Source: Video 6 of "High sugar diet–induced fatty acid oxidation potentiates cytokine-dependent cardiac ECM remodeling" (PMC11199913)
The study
The authors rear adult Drosophila on a normal diet (0.15 M sucrose) or a high sugar diet (1 M sucrose) and test how diet and lipid metabolism in the pericardial cells beside the heart affect the heart's extracellular matrix and its beating.

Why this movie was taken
It is the normal-diet control in a set of four heart movies (Videos 6 to 9); the others are the same genotype on high sugar, and high-sugar flies with the fatty acid oxidation gene whd knocked down or knocked out in pericardial cells. This fly is dot-Gal4; tub-Gal80ts, the pericardial-cell driver with no target transgene. The movie shows the second chamber of the heart tube in a semi-intact adult female, in bright-field with a 20× water immersion lens; there is no fluorescent marker. Neighbouring pericardial cells and fat were removed to expose the tube. Single grayscale panel with a black surround. Captured at 100 frames per second for 10 s; the file has 300 frames, many repeated, so its exact frame timing is unsure. No scale bar or clock.

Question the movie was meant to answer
How do the walls of the heart tube move over time in a control fly on a normal diet, and with what rhythm?

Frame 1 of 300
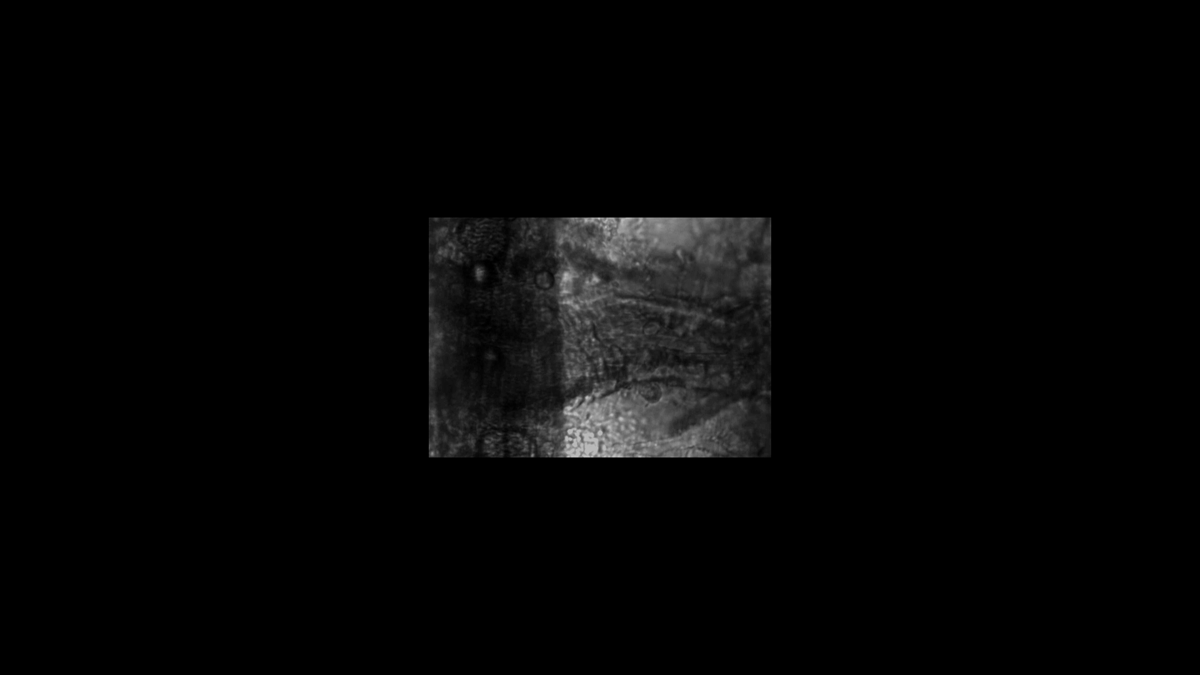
The heart of this adult female is a muscular tube, one layer of paired cardiomyocytes thick, running along the dorsal midline under the cuticle. In flies generally, ring-like and spiral myofibrils in these cells squeeze the lumen, a sheet of longitudinal muscle lies along its ventral face [PMC10822924], and valved ostia admit hemolymph as the tube relaxes. The beat is myogenic, so it can continue in a semi-intact preparation, typically at 1–3 Hz in young flies [PMC5459509]. A collagen-rich matrix containing Pericardin ties the tube to alary muscles and pericardial cells, nephrocytes that filter hemolymph and can influence the heart through secreted proteins. The study asks whether a sugar-altered lipid metabolism in those cells changes this matrix and the beat; this normal-diet driver control supplies the reference rhythm.

Here the two lateral walls of the second chamber appear as roughly lengthwise edges with a wide space between them, so the lumen is not collapsed. Fine striations between the walls are probably myofibrils of the heart and its ventral muscle. A rounded body against one wall may be a leftover pericardial cell or a bulging cardiomyocyte nucleus. An open lumen does not settle the phase, because a partly contracted chamber can also stay open; the opposing walls must be followed through contraction and relaxation.

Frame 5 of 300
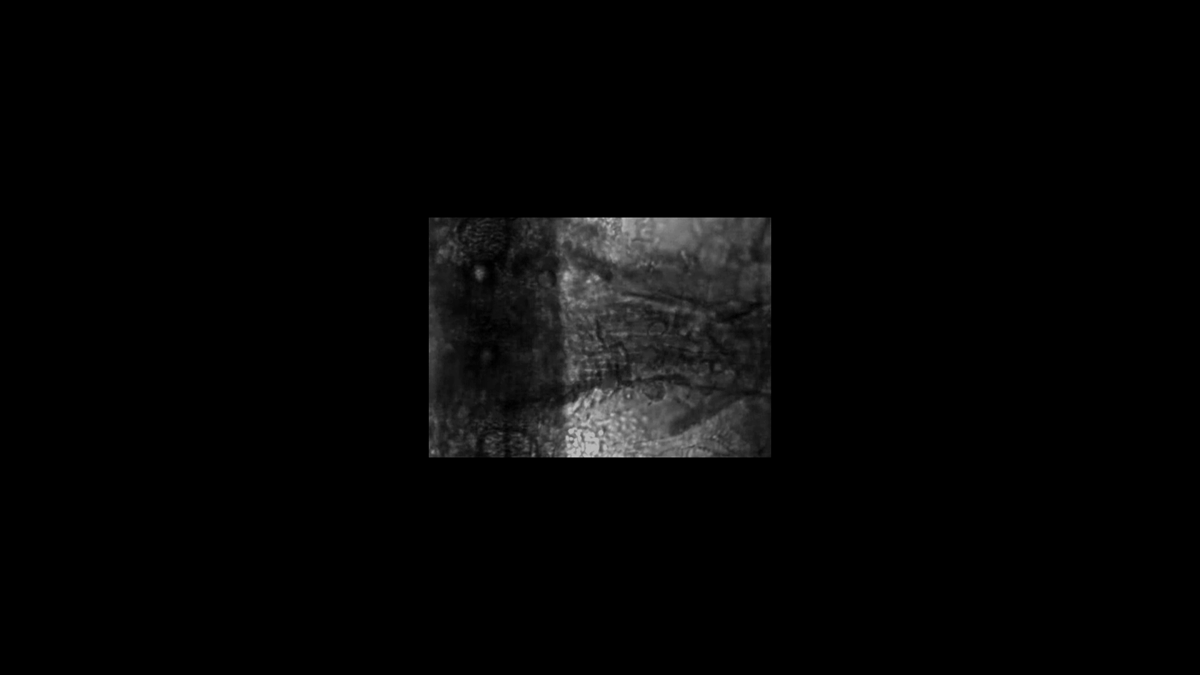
The cardiomyocytes finish a contraction and begin to let go: the opposing walls draw together by roughly a tenth of the tube's width, are closest at frame 3, and have started apart again by frame 5. Both walls take part, which fits shortening of circular and spiral myofibrils. In muscle generally, a calcium rise drives such shortening, and calcium removal lets elastic recoil from the matrix and alary attachments reopen the tube.

The heart also slides along its own axis. An oval body between the walls, probably a cardiomyocyte nucleus, and the rounded body outside one wall both move toward the narrower end of the chamber, by a few percent of the tube's width, while granular tissue beside the heart moves much less. Lengthwise striations become clearer at the same time. This suggests pull along the heart, perhaps from the ventral longitudinal muscle or a neighbouring chamber, with some movement through focus.

The walls were already moving inward at the start, so their first separation need not be the resting width, and the full depth of the beat cannot be judged yet. One peak at uncertain timing gives no rhythm.

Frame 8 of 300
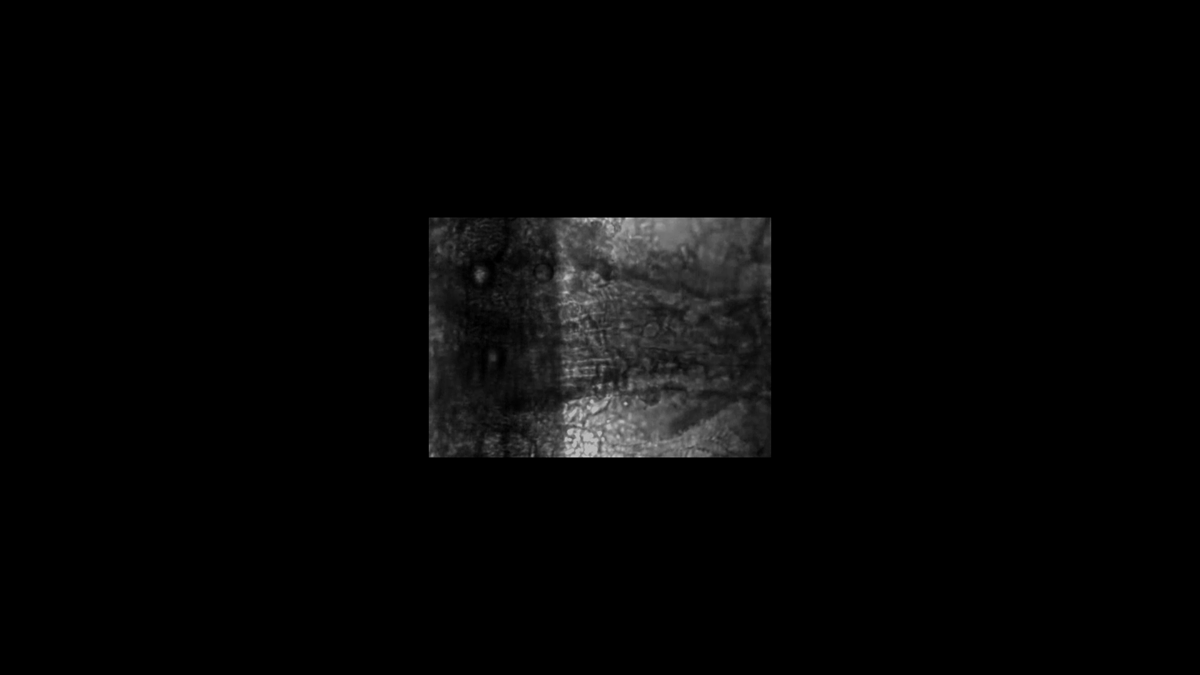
The heart wall is relaxing, and the second chamber widens toward diastole. Both lateral walls move outward, leaving the tube about a third wider through its middle and about a fifth wider at its narrower end. Most of this opening happens between frames 5 and 7, and the walls then slow rather than stop.

Underneath, calcium is probably being cleared from the cardiomyocytes, so their circular and spiral myofibrils let go while the stretched matrix and alary attachments pull the wall open. The rounded body moves outward only about a third as far as the wall edge beside it, so the wall partly covers it; this fits a loosely tethered cell outside the muscle, such as a leftover pericardial cell, better than a nucleus within the wall. The presumed nucleus turns from a flattened oval into a rounder outline. It and the rounded body also slide back along the tube, so the lengthwise pull is ending as the tube opens. Crosswise striations, probably circular myofibrils, now show near one wall.

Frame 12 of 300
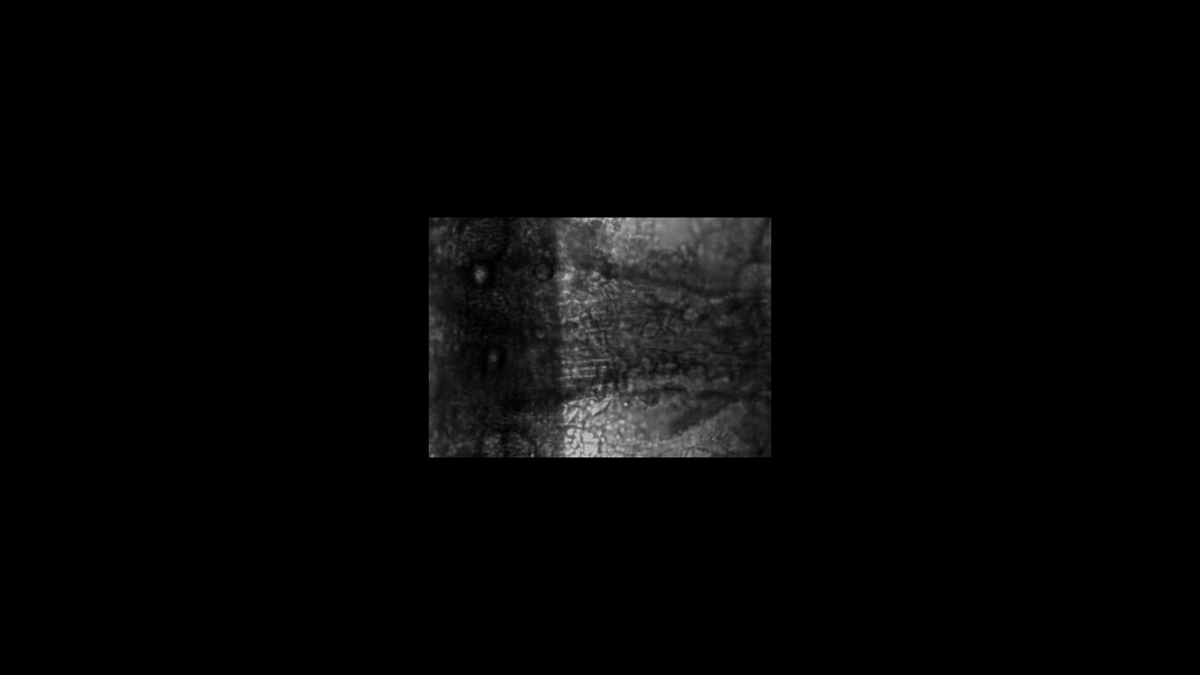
The second chamber has nearly finished relaxing and now sits wide, at or near diastole. After the rapid opening, the lateral walls barely move: one creeps outward by far less than in the previous step, while the opposite wall and its rounded body hold their place. The presumed nucleus keeps its rounded outline and position, so no new contraction has begun.

Fast opening followed by slow settling fits cardiomyocytes whose calcium has mostly been cleared, leaving outward pull from the matrix and alary attachments nearly balanced by the resting stiffness of the wall. The crosswise striations and a wavy line along the moving wall become a little crisper, probably because circular myofibrils there shift slightly into focus as the wall settles.

In fly hearts, this resting interval lasts until the next pacemaker depolarization and largely sets the beat rate. Repeated frames may exaggerate the stillness, so its duration cannot yet be read.

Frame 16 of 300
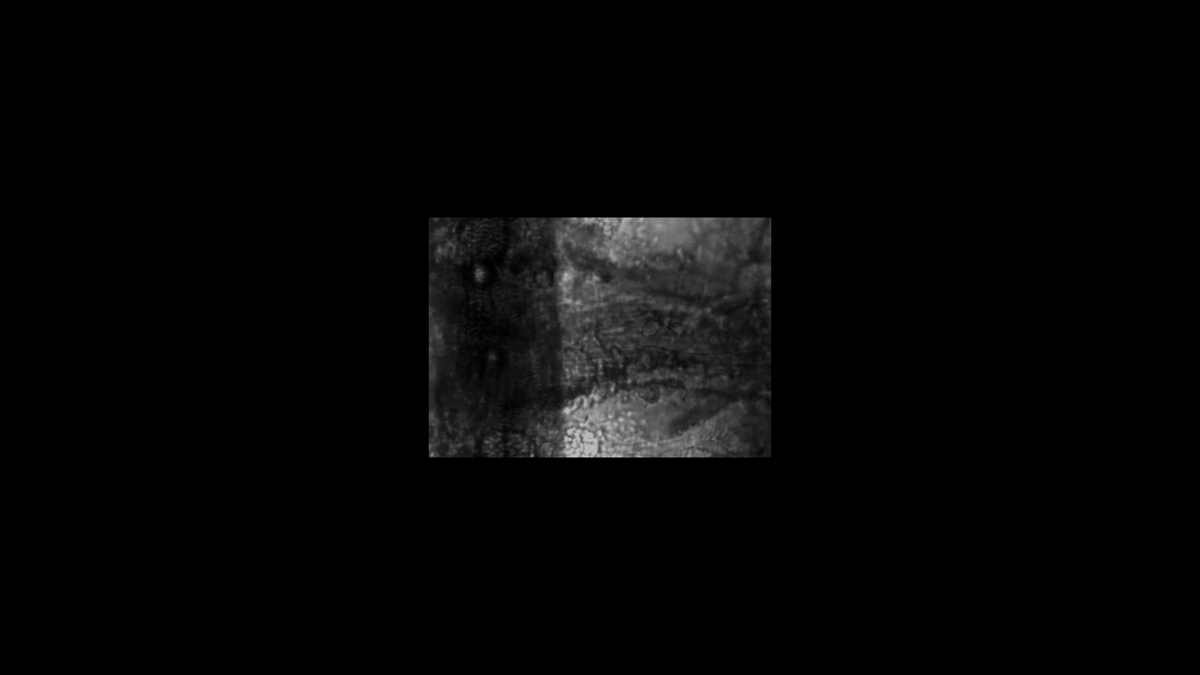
The cardiomyocytes fire again, and the second chamber leaves diastole for systole. The tube holds its wide shape, then narrows in one abrupt step by nearly a fifth. Both lateral walls move inward, one almost twice as far as the other. The rounded body follows the less mobile wall only part of the way, while granular tissue outside, probably residual fat, barely moves, so this is contraction rather than drift of the preparation.

A pacemaker depolarization has presumably admitted calcium and released more from the sarcoplasmic reticulum, shortening the circular and spiral myofibrils. Wide and narrow ends of the chamber step inward within the same frame, so activation spreads along it faster than these frames resolve. The unequal travel may reflect uneven matrix or alary tethering, or a tilted tube. The presumed nucleus hardly shifts in either direction, so this contraction begins without a lengthwise pull.

Crosswise striations fade and a dark jagged line sharpens in the wall, perhaps a cell junction or fold brought into focus. Uncertain frame timing means that neither beat interval nor contraction speed can be read yet.

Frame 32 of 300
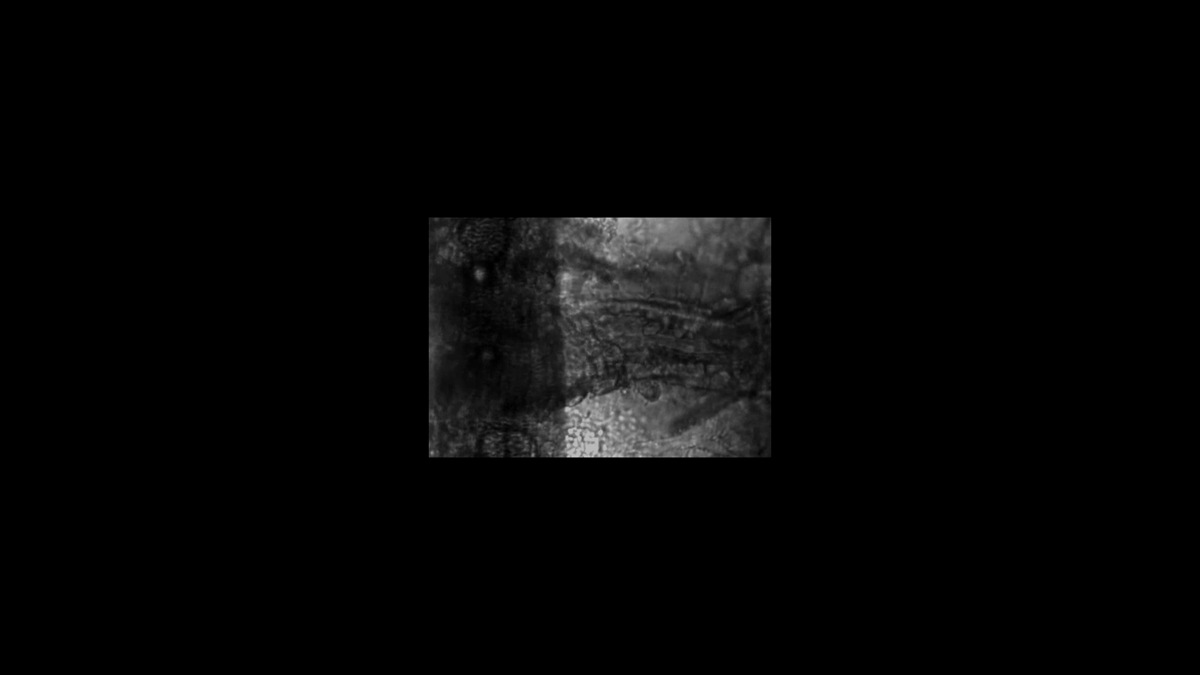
The second chamber goes through one full beat and is again in systole. The cardiomyocytes first deepen the contraction over frames 17–19, drawing both lateral walls in as sharp, ridged edges. They then relax quickly through a half-open state at frame 21, hold a wide diastole with little movement, and contract again abruptly at frame 31. The two systoles have nearly the same wall positions and shape, so successive beats look alike. The tube narrows by about a third through its middle and about a fifth at its narrower end.

Late in systole the presumed nucleus and rounded body again slide together toward the narrower end, farthest at frames 20–21, and slip back as the tube opens. The slide has died away by about frame 25, which suggests intact elastic recoil and tethering; its source is probably muscle beyond or beneath this chamber.

In diastole, curved crosswise striations cross lengthwise ones, probably circular myofibrils over the ventral longitudinal muscle. They blur as the wall shortens and shifts through focus.

Contractions begin 15 frames apart. If the file spans 10 s evenly, that is about two beats per second, within the 1–3 Hz reported for denervated hearts of young flies [PMC5459509], but uncertain frame timing leaves this provisional.

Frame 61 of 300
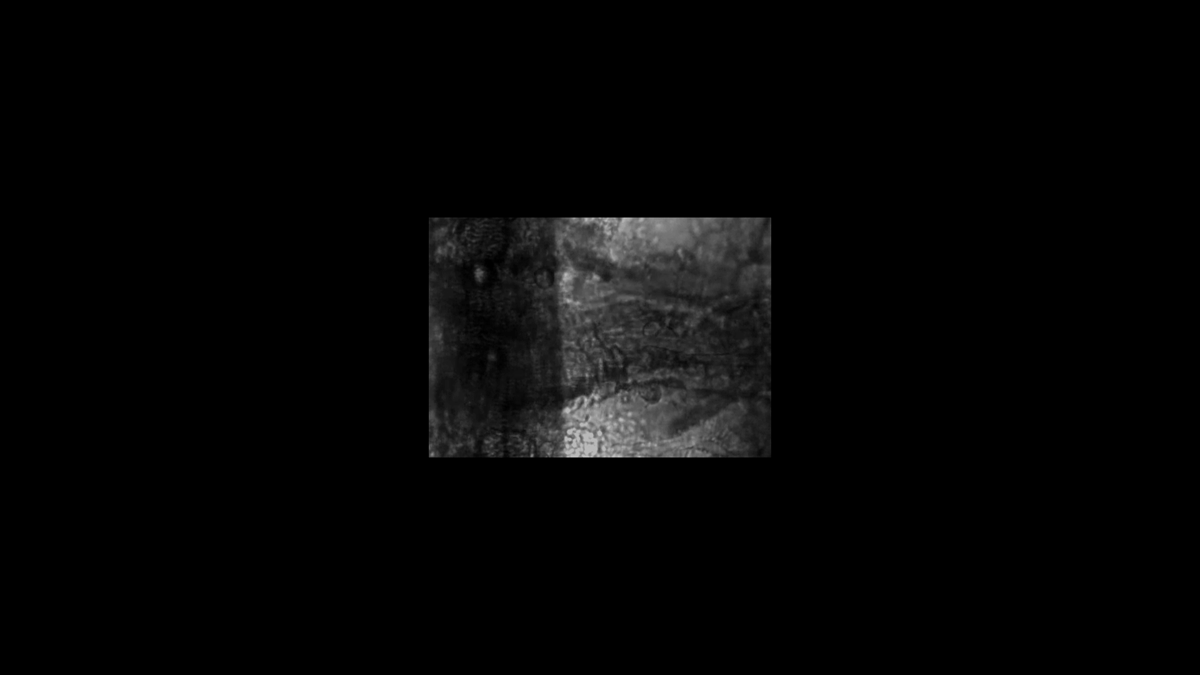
The heart keeps a regular rhythm: the second chamber completes about two more beats and is caught here early in the next contraction, with no visible drift in its resting width or shape. In the last cycle, the walls snap inward to full systole, pass through half-relaxation, and spring back to wide diastole within a few frames. They then stay almost still until the next abrupt inward step, so diastole fills more than half the cycle. The presumed nucleus flattens at peak contraction and rounds again as the tube opens, which supports strain in the wall rather than a change of focus alone.

Contraction onsets again recur 15 frames apart, at 31, 46 and 61; even playback gives about two beats per second. Such repeatability suggests steady pacemaking and calcium cycling, with matrix and alary attachments restoring the tube each time.

The lengthwise slide of the nucleus and rounded body also repeats, but it is slipping later in the beat: it peaks at frame 37, then at frame 53 once the tube is nearly open. Its interval is therefore about 16 frames, longer than the beat, so the pull may have its own rhythm. The narrower end reopens up to a frame after the rest of the chamber, possibly because relaxation travels along the heart, though this pull or uneven tethering could also explain it.

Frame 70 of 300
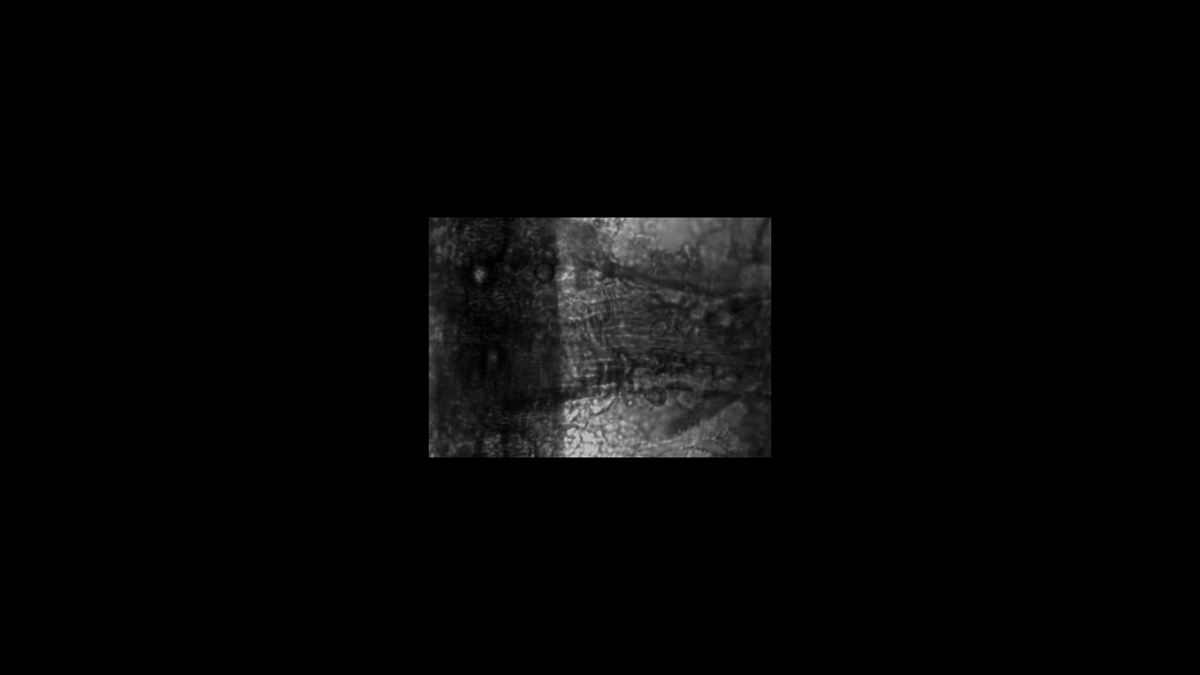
The second chamber completes the contraction it had begun and returns to diastole, so this is one full beat with no sign of change in the heart's working state. The cardiomyocytes reach systole within about two frames and hold it briefly. The tube then reopens over roughly five frames, fast at first and slower near full width, so shortening is quicker than relaxation. That fits rapid calcium release followed by slower calcium removal and elastic recoil.

The wall beside the rounded body again travels only about two-thirds as far as its partner, so the asymmetry repeats and probably reflects stiffer tethering on that side or a tilted tube. Both ends of the chamber contract within the same frame, but the narrower end reopens slightly later; slower local relaxation, uneven attachment or lengthwise pull could each hold it back.

The pull along the heart now comes after the tube has opened. The presumed nucleus and rounded body slide toward the narrower end and are farthest along at frames 69–70, about four frames after reopening. Wall relaxation alone cannot explain a slide that arrives in diastole, so a separate contraction nearby probably causes it. Curved crosswise striations, probably circular myofibrils, reappear over lengthwise ones.

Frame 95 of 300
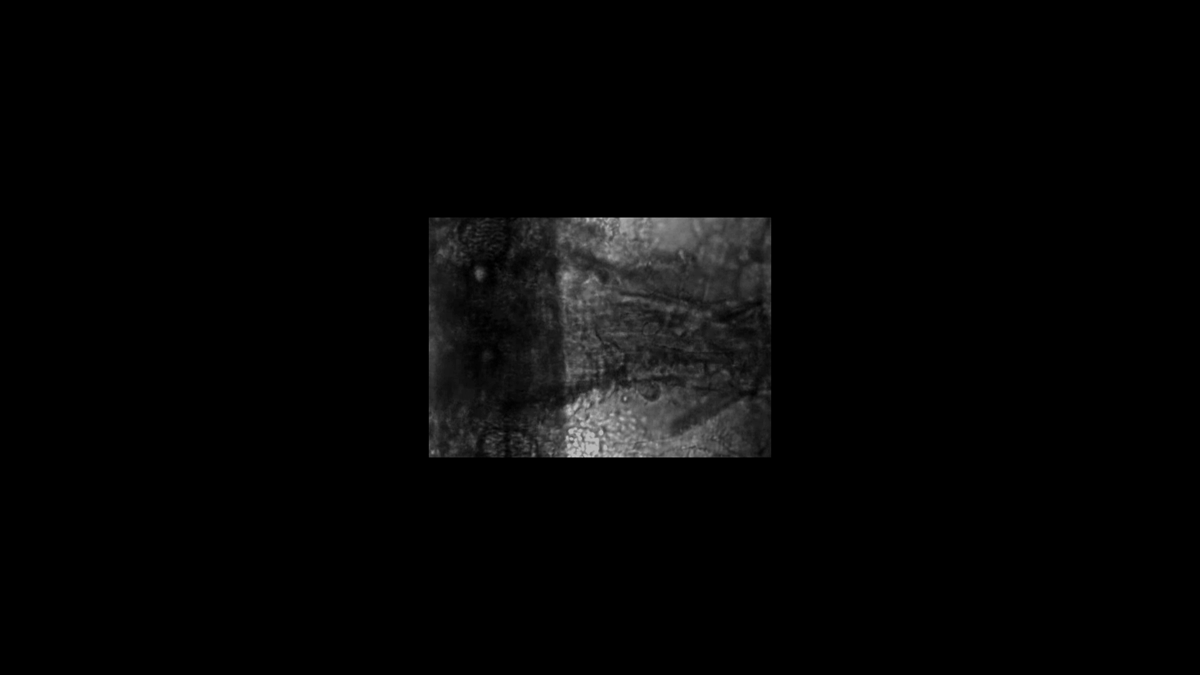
The heart keeps the same rhythm and returns to the same shapes, so pacemaking and recoil look unchanged. Contractions begin at frames 76 and 91, and the second chamber has just passed peak systole and is starting to reopen, matching its state 15 frames earlier; even playback would still give about two beats per second. Resting width also matches the previous diastole.

The pull along the tube falls in the middle of this diastole. The presumed nucleus and rounded body slide toward the narrower end, peak at frames 85–86 while the walls stay wide, and are mostly back before the walls close at frame 91. Both contractions start without a fresh slide, so the pull neither triggers the local beat nor follows from it. The tissue near the narrower end moves most, the wide end hardly at all, and the flanking fat stays put. A muscle beyond that end, such as a neighbouring chamber or the ventral longitudinal muscle, is therefore probably contracting at its own pace.

Narrowing takes about two to three frames, half of it in the first, and reopening about four, with near-full width lasting about half the cycle.

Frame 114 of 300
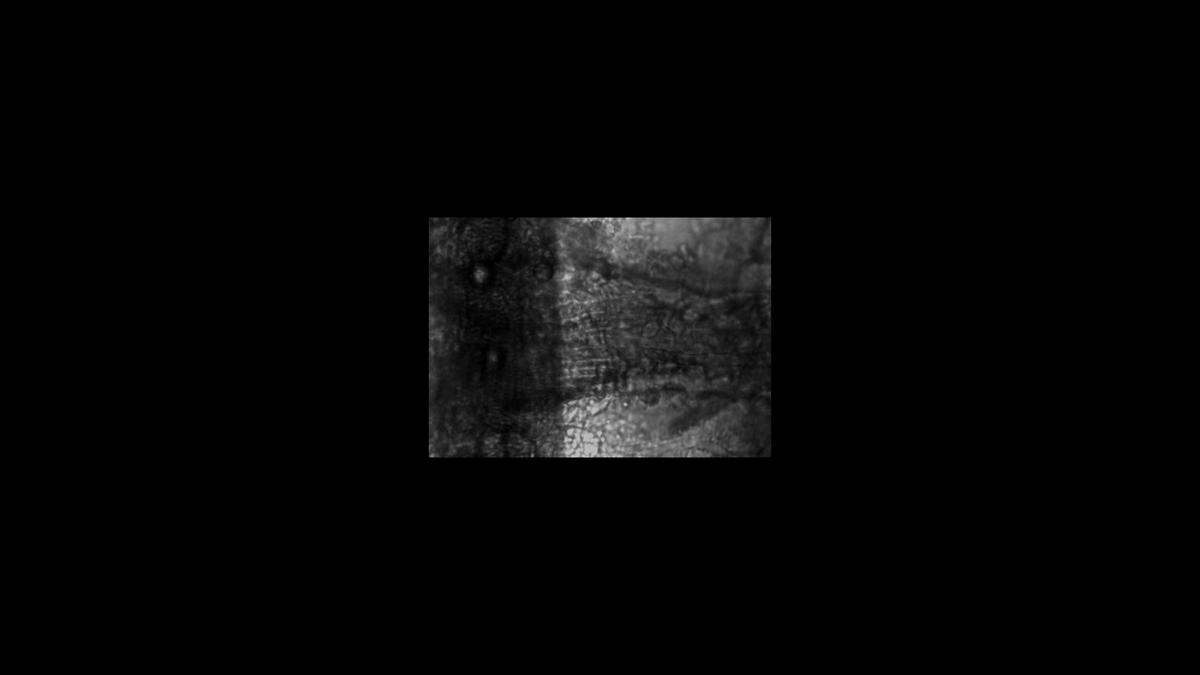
The heart completes another full beat and returns to wide diastole, with the same systolic and resting shapes as before, so pacemaking and elastic recoil appear stable. Contraction begins at frame 105 and half-reopening comes near frame 110, both about 14 frames after the previous beat's, still about two beats per second if playback is even. Most reopening occurs within three frames of systole, then the walls settle, consistent with quick recoil once the myofibrils release.

The presumed nucleus and rounded body again slide together toward the narrower end, now peaking at frames 103–104, just before the walls close. They slip back during systole and stay still in the diastole that follows. This pull comes about 17 to 18 frames after the last one, when it fell in mid-diastole, so its timing just before this contraction is probably coincidence rather than a trigger. A separately paced muscle, perhaps ventral longitudinal muscle or another heart chamber, remains the likeliest source.

A second round body beyond the far wall, possibly a residual pericardial cell, is clear in diastole and lost in systole. The beat therefore probably moves tethered tissue in depth too, which partly explains why crosswise myofibrils come and go.

